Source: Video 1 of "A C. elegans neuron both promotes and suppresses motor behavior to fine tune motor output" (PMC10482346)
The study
The authors use optogenetics, laser ablation, calcium imaging and mutants to test what the interneuron pair RIM does in the control of reversals (backward crawling) in C. elegans.

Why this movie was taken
It belongs to the optogenetic assay of reversals. Day 1 adult worms carry Chrimson, a red-light-driven channelrhodopsin, in RIM under the gcy-13 promoter. The label "RIM::Chrimson, ATR-" means no all-trans retinal, the cofactor Chrimson needs; a companion movie shows worms with it. Worms crawl freely on a plate with a thin layer of OP50 bacteria. In the assay, one 5 s pulse of amber light (590 nm, about 0.2 mW/mm2) is given. The view is a single greyscale field with several whole worms as dark, wavy shapes; no fluorescence is shown. The blurred side bars are only padding. The label is absent from the first frame. Pulse time, frame rate and scale are not stated, and the file contains many repeated frames.

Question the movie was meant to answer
How do worms of this genotype, without retinal, move before, during and after the light pulse?

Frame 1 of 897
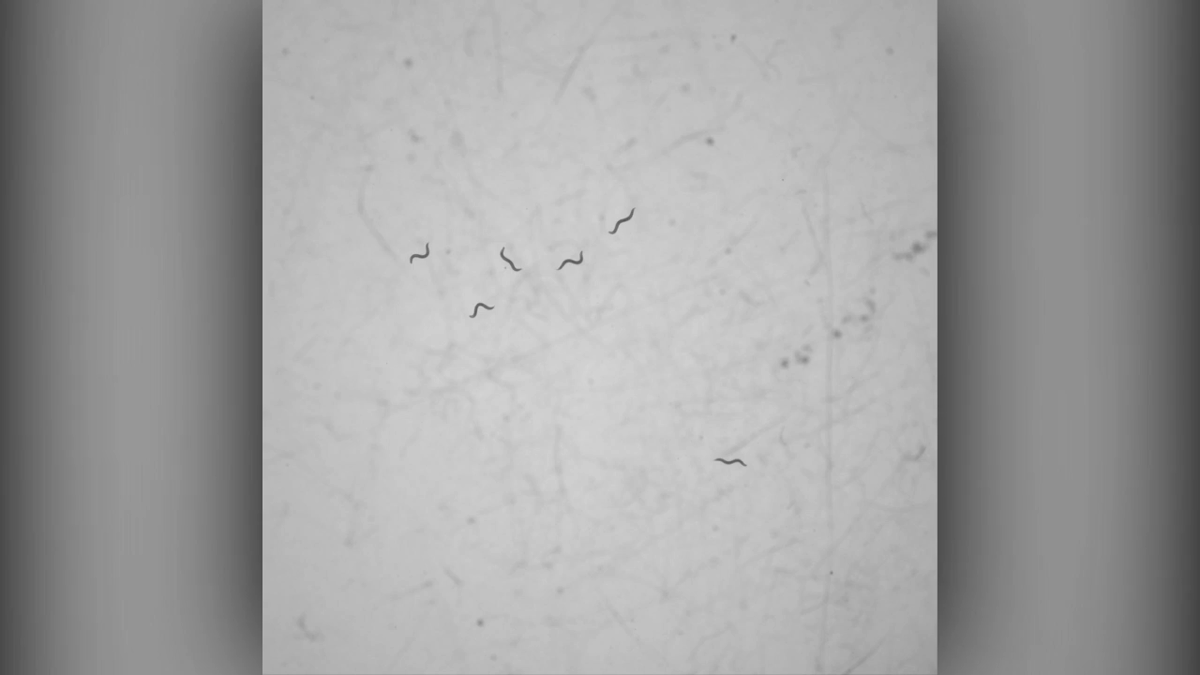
Six adult worms lie on the lawn, each holding the body wave that drives crawling: dorsal muscle contracts where the opposing ventral muscle relaxes, leaving alternating bends from head to tail. Five are loosely grouped and one is apart. A single still cannot show which end leads, so forward crawling, reversing and pausing remain open, and nothing here shows whether the light is on.

From other work, forward crawling relies on AVB and PVC interneurons driving B-type motor neurons, and reversal on AVA, AVE and AVD driving A-type motor neurons. The RIM pair in the head is tied to the reversal side by gap junctions with AVA and AVE, and also releases tyramine and glutamate, so its effect on reversals may depend on its activity and on which output dominates.

Chrimson in RIM should depolarize the cells under amber light, but the channel needs retinal to absorb the light, and worms do not make enough of their own. Here RIM probably carries mostly non-functional opsin. These animals therefore test what the genotype and the light do by themselves, including any native light or heat response. If RIM is not activated, the pulse should leave only the spontaneous mixture of forward runs, reversals and turns.

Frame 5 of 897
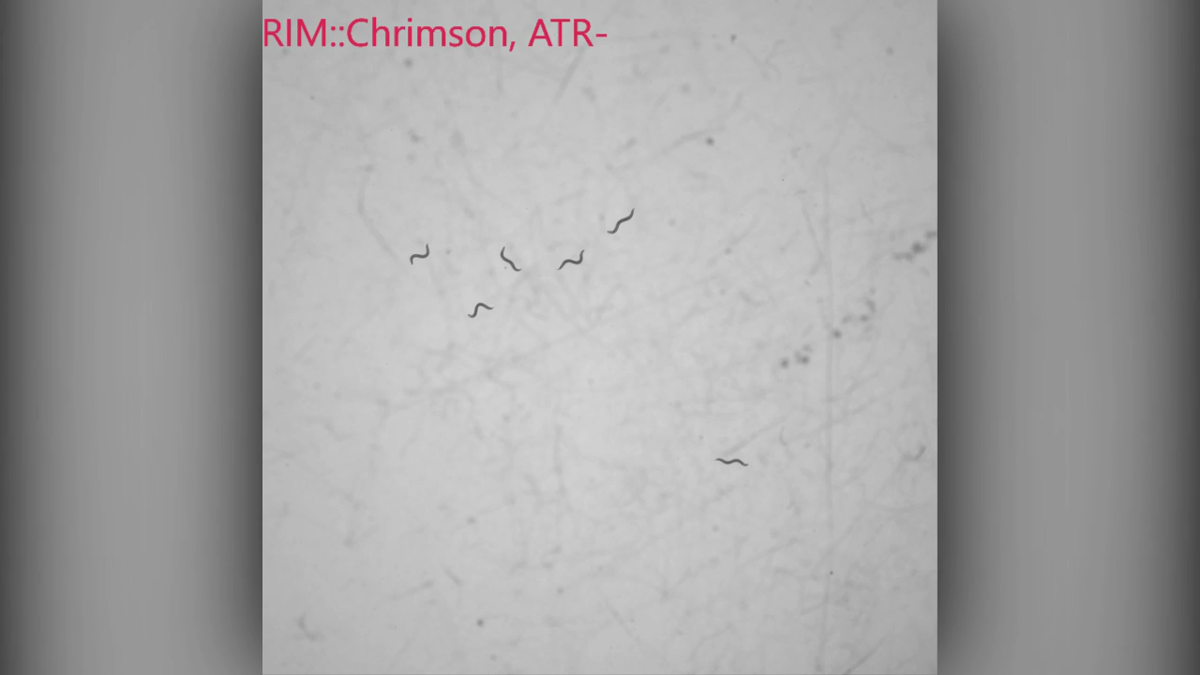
The worms are already crawling, although only slightly over these few frames. The isolated worm, the lowest of the grouped five and the group member just below the uppermost worm have each slid about 3 to 4% of a body length along their own axes, on different headings, while keeping almost the same bends. The other three shift by only 1 to 2%, still along their axes. This fits ordinary crawling, in which motor neurons and body-wall muscle pass bends along the body so that each segment follows roughly the path of the one ahead.

Different headings on the plate do not mean different motor programs. In the three fastest worms the blunter end leads and the finer, more tail-like end trails, so each is probably running forward on the AVB/B-type side. The difference is small at this magnification, so reversal on the AVA/A-type side is only made less likely. No worm shows an abrupt stop or sharp bend, and no shared change of movement is visible, so this is best treated as a starting point, with the pulse time still unknown.

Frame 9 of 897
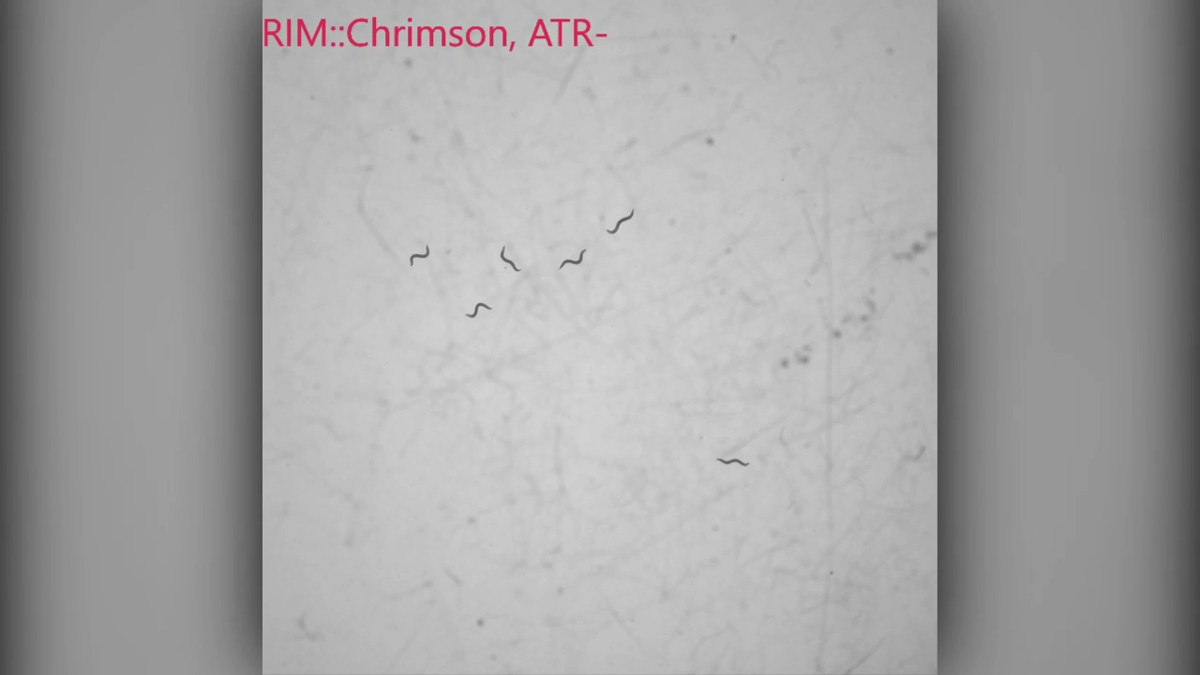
All six worms are crawling, each sliding 1 to 4% of a body length along its own axis with nearly unchanged bends. The isolated worm and the lowest of the group move most, and the group member just below the uppermost worm keeps going the same way. The uppermost and outer-edge worms slide almost as far, while the sixth, lying between the outer-edge worm and the other group members, moves least.

Continued travel without a switch suggests that each worm's command circuit is staying in one state, with motor neurons probably still relaying bends between neighbouring segments through stretch-sensitive feedback, as other work suggests for forward crawling. The finer, tail-like end trails in most of the worms, which fits forward travel. The interval is too brief to show how stable that state is. No worm changes direction, and no shared response appears, so these frames do not yet test the effect of light without retinal.

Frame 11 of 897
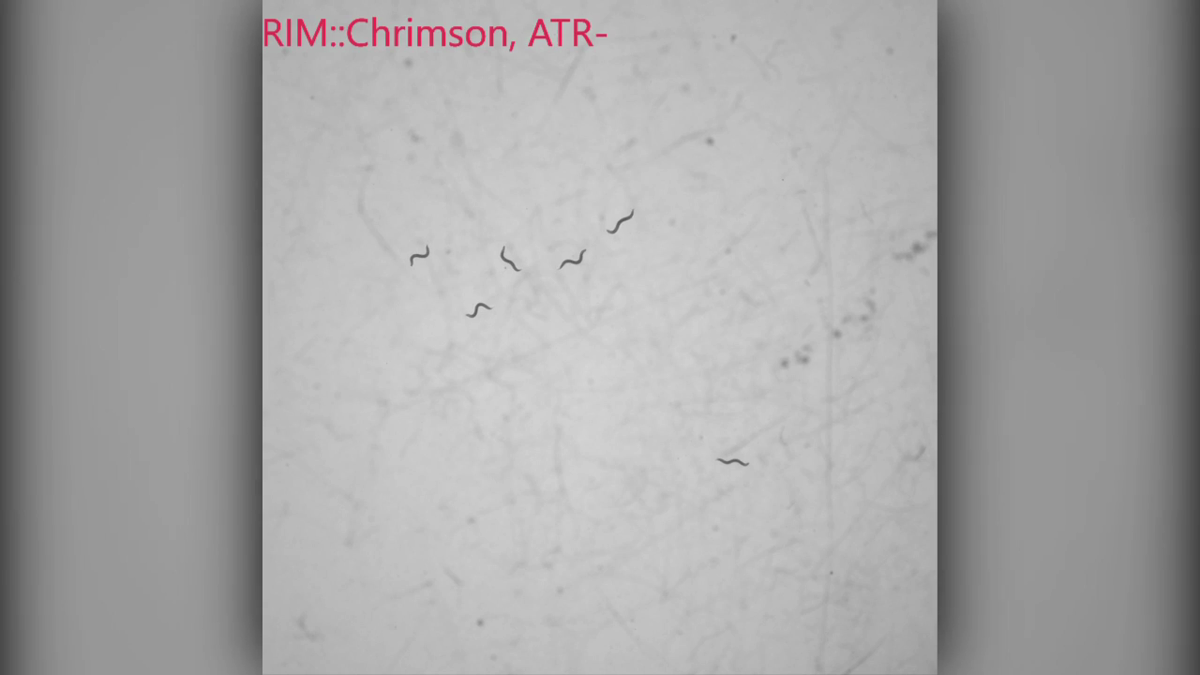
None of the six worms visibly moves or reshapes its body over this interval, including the isolated worm and the lowest of the group, which had both been sliding along their own axes. This should not be read as a shared pause: the file repeats many frames, so little or no real time may have passed between these two images.

A true simultaneous stop would need all the worms' motor circuits to fall silent together, and nothing here supports that. The bends each worm holds show only that its dorsal and ventral muscles keep their last pattern of opposing contraction. The interval therefore says nothing new about whether the forward or reversal circuit is active in any animal, or about light acting on RIM without retinal.

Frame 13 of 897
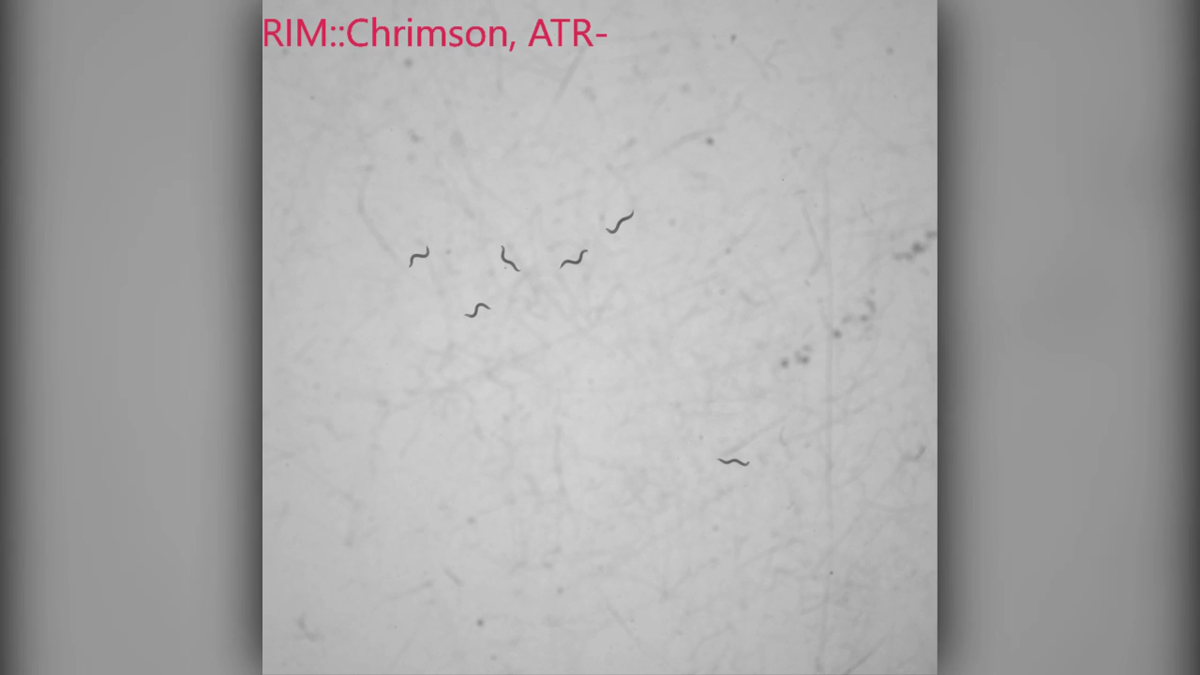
The worms are crawling on as before. The group member just below the uppermost worm, the outer-edge worm and the isolated worm each slide about 3 to 4% of a body length along their own axes, and the lowest and uppermost worms about 2%, all on the same headings and with their bends almost unchanged. The sixth worm moves by less than 1%, the first hint that it is slower than the rest.

This resumption without any change of heading supports reading the preceding stillness as repeated images rather than a shared pause. The command state in each moving worm, probably forward, has simply persisted, with its motor neurons still passing bends along the body. No worm switches direction or turns sharply, so nothing yet points to a response to light, and the pulse may not have begun.

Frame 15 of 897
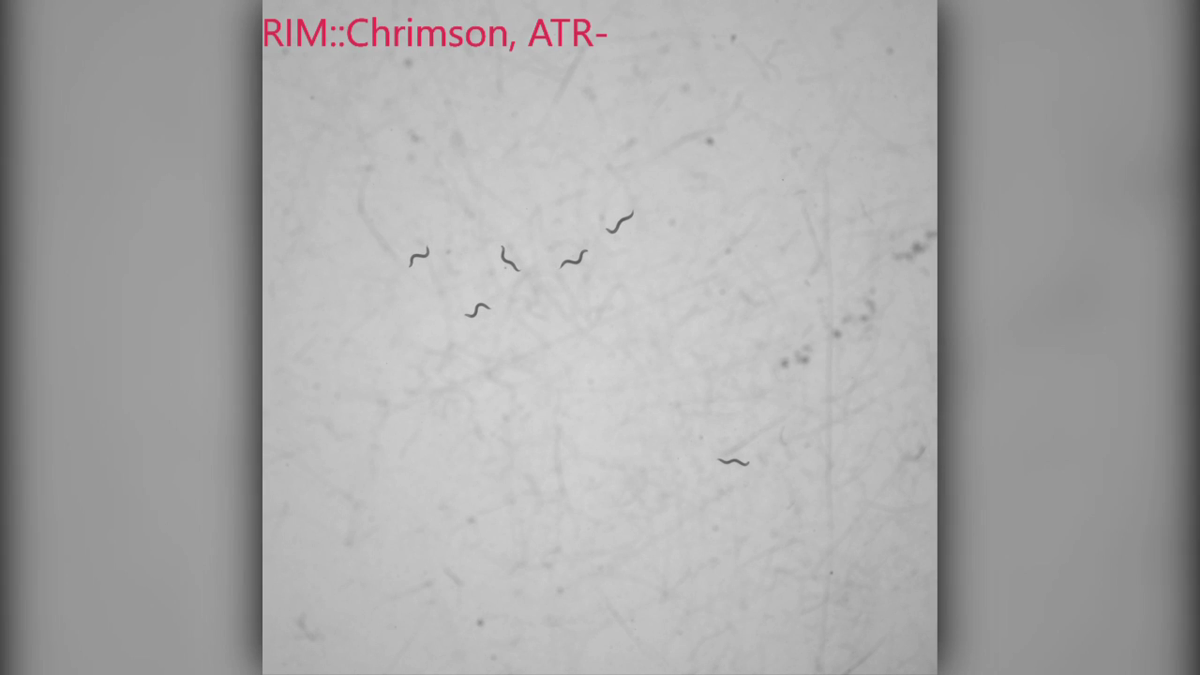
All six worms keep the same position and posture over this interval, including the isolated worm and the two group members that had been creeping along their own axes. As with the earlier still stretch, which ended with the same worms sliding on in unchanged directions, this is most likely repeated images with little or no real time between them, not a shared pause.

The result therefore adds nothing about whether the forward or the reversal circuit is active in any animal. It also cannot count as evidence that RIM without retinal fails to respond, because the light may not be on yet and the worms may not have had time to react.

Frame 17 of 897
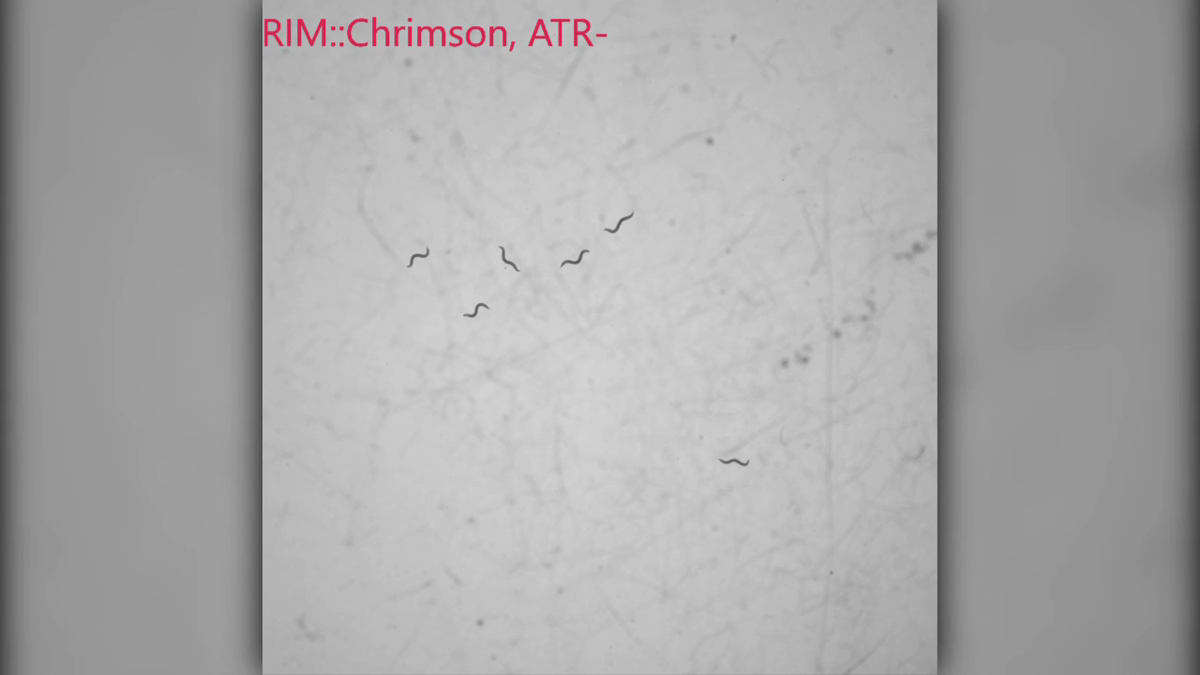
The worms crawl on with no change of motor state. The group member just below the uppermost worm, the outer-edge worm and the lowest worm each slide about 3 to 4% of a body length on unchanged headings. The uppermost worm edges about 2% along its axis toward its approaching neighbour, and the sixth worm creeps by a similar amount. The isolated worm barely moves in this one step, after larger steps before.

Stillness has again ended with unchanged headings, which strengthens the case for repeated images. Each worm's command circuit has probably stayed in one state, most likely forward, while its motor neurons keep passing bends along the body. The worms move in different directions, with no shared switch or sharp turn, so nothing yet suggests a response to light.

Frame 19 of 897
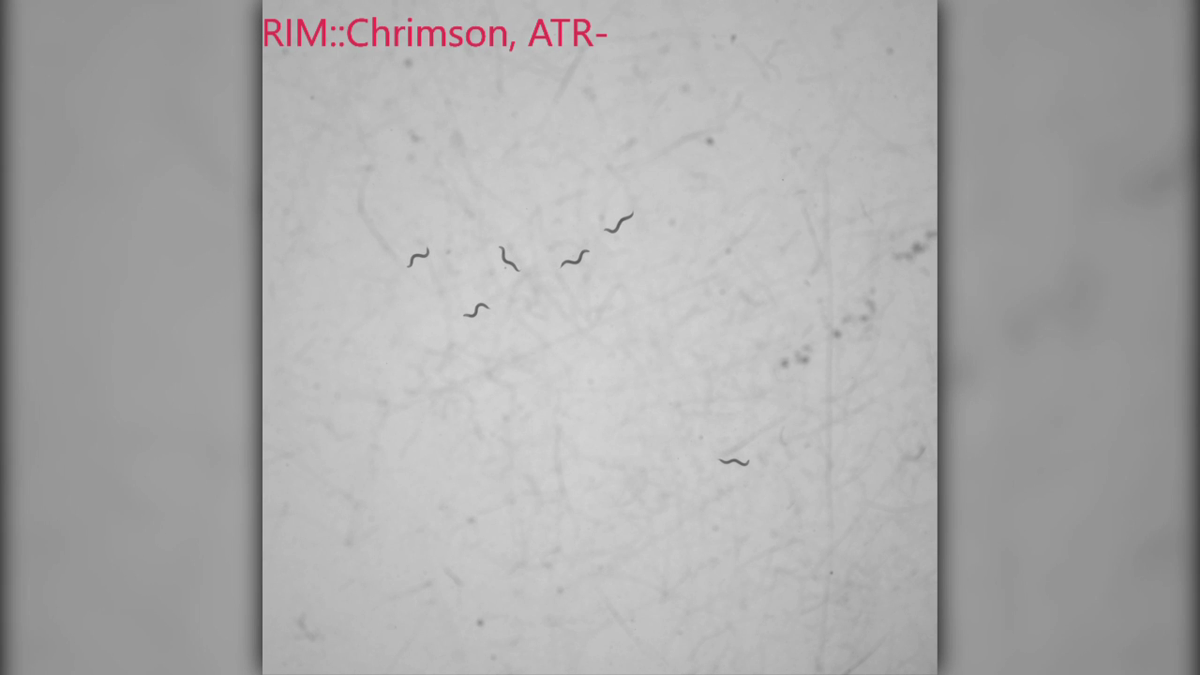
None of the six worms visibly moves or changes its bends over this interval, including those that had been sliding along their own axes. Like the two earlier still stretches, each of which ended with the same worms crawling on in unchanged directions, this is most likely a repeated image with little or no real time in it, not a shared pause.

Each worm's motor neurons and muscles therefore show only the pattern of opposing bends they already had. The stillness adds nothing to the case for forward crawling, and it cannot be credited to light, to RIM, or to the lack of retinal.

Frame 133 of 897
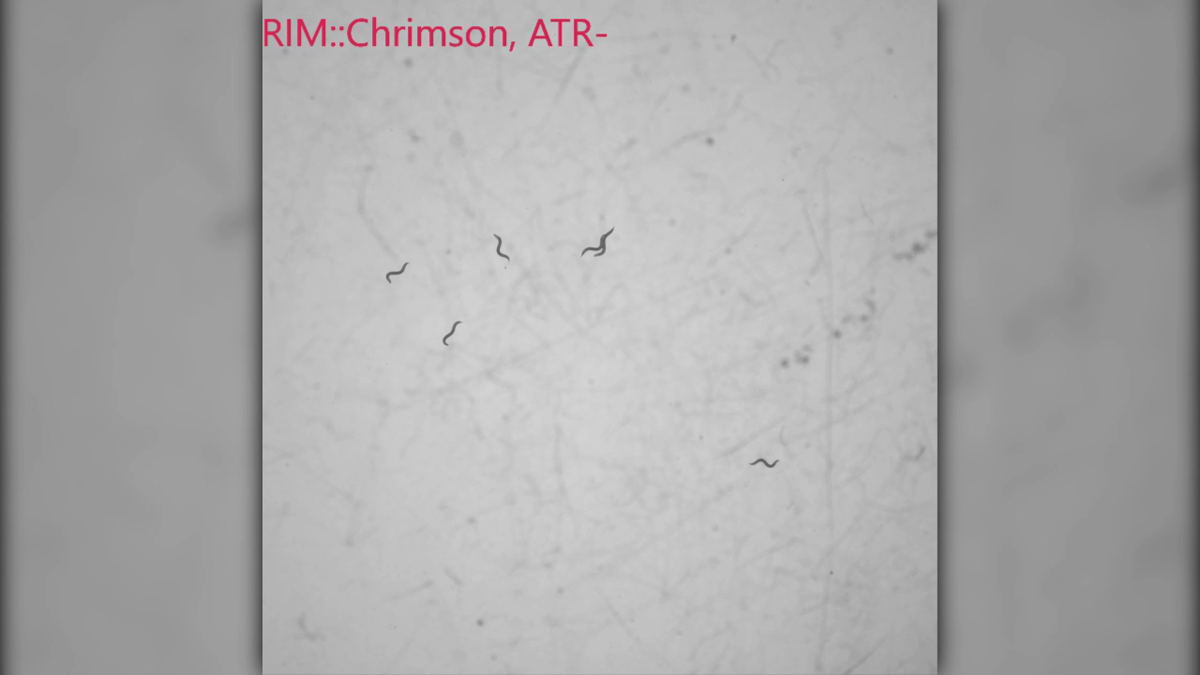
All six worms keep crawling, each on its own heading, and none reverses or turns sharply. The isolated worm and the lowest of the group each travel about one body length. The outer-edge worm goes nearly as far, while the sixth worm advances only about half a body length, so it is the slowest. Bends now change along the bodies as they travel, as expected when motor neurons pass alternating dorsal and ventral contraction from segment to segment. The lowest worm also curves gradually off its original line, probably by biased bending at its leading end.

The uppermost worm and its neighbour meet leading end to leading end near frame 85 and slide alongside each other without withdrawing: both trailing ends keep being drawn in at about their earlier pace. In other work, nose touch can trigger reversal through ASH, FLP and OLQ, so this contact was probably too gentle or glancing to recruit AVA. Such sustained runs, with the blunter end leading, make forward crawling the likelier state, since spontaneous reversals are usually short. No shared response appears, but the pulse time remains unknown.

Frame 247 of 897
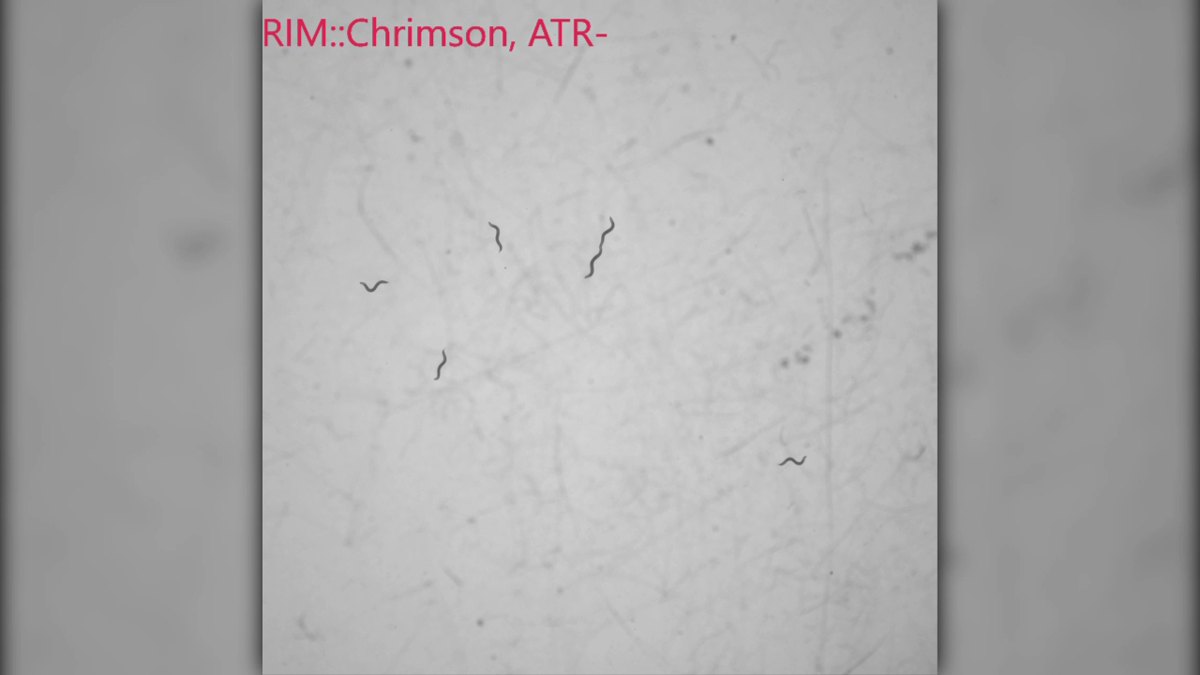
The worms keep to sustained crawling, and none stops, reverses or makes a sharp turn. The isolated worm, the outer-edge worm and the lowest of the group each advance about one body length on continuing courses, with bends changing along their bodies. Their pace roughly matches the previous interval, so persistent B-type drive under AVB, the forward program, remains the likeliest state. The sixth worm again covers only about half a body length. It may be slowing on food, which in other work involves dopamine from mechanosensory neurons, but nothing here tests that.

The two touching worms crawl past each other. Each leading end emerges beyond the partner while each trailing end is drawn along the partner's flank, until they form a line about two body lengths long, touching near their trailing ends. The tail of the worm now above shortens steadily as a side branch and never re-extends, so neither animal backs away. Body contact along the whole length therefore failed to trigger AVA-driven withdrawal in either. No shared light response appears, but with the pulse time unknown, this could be baseline.

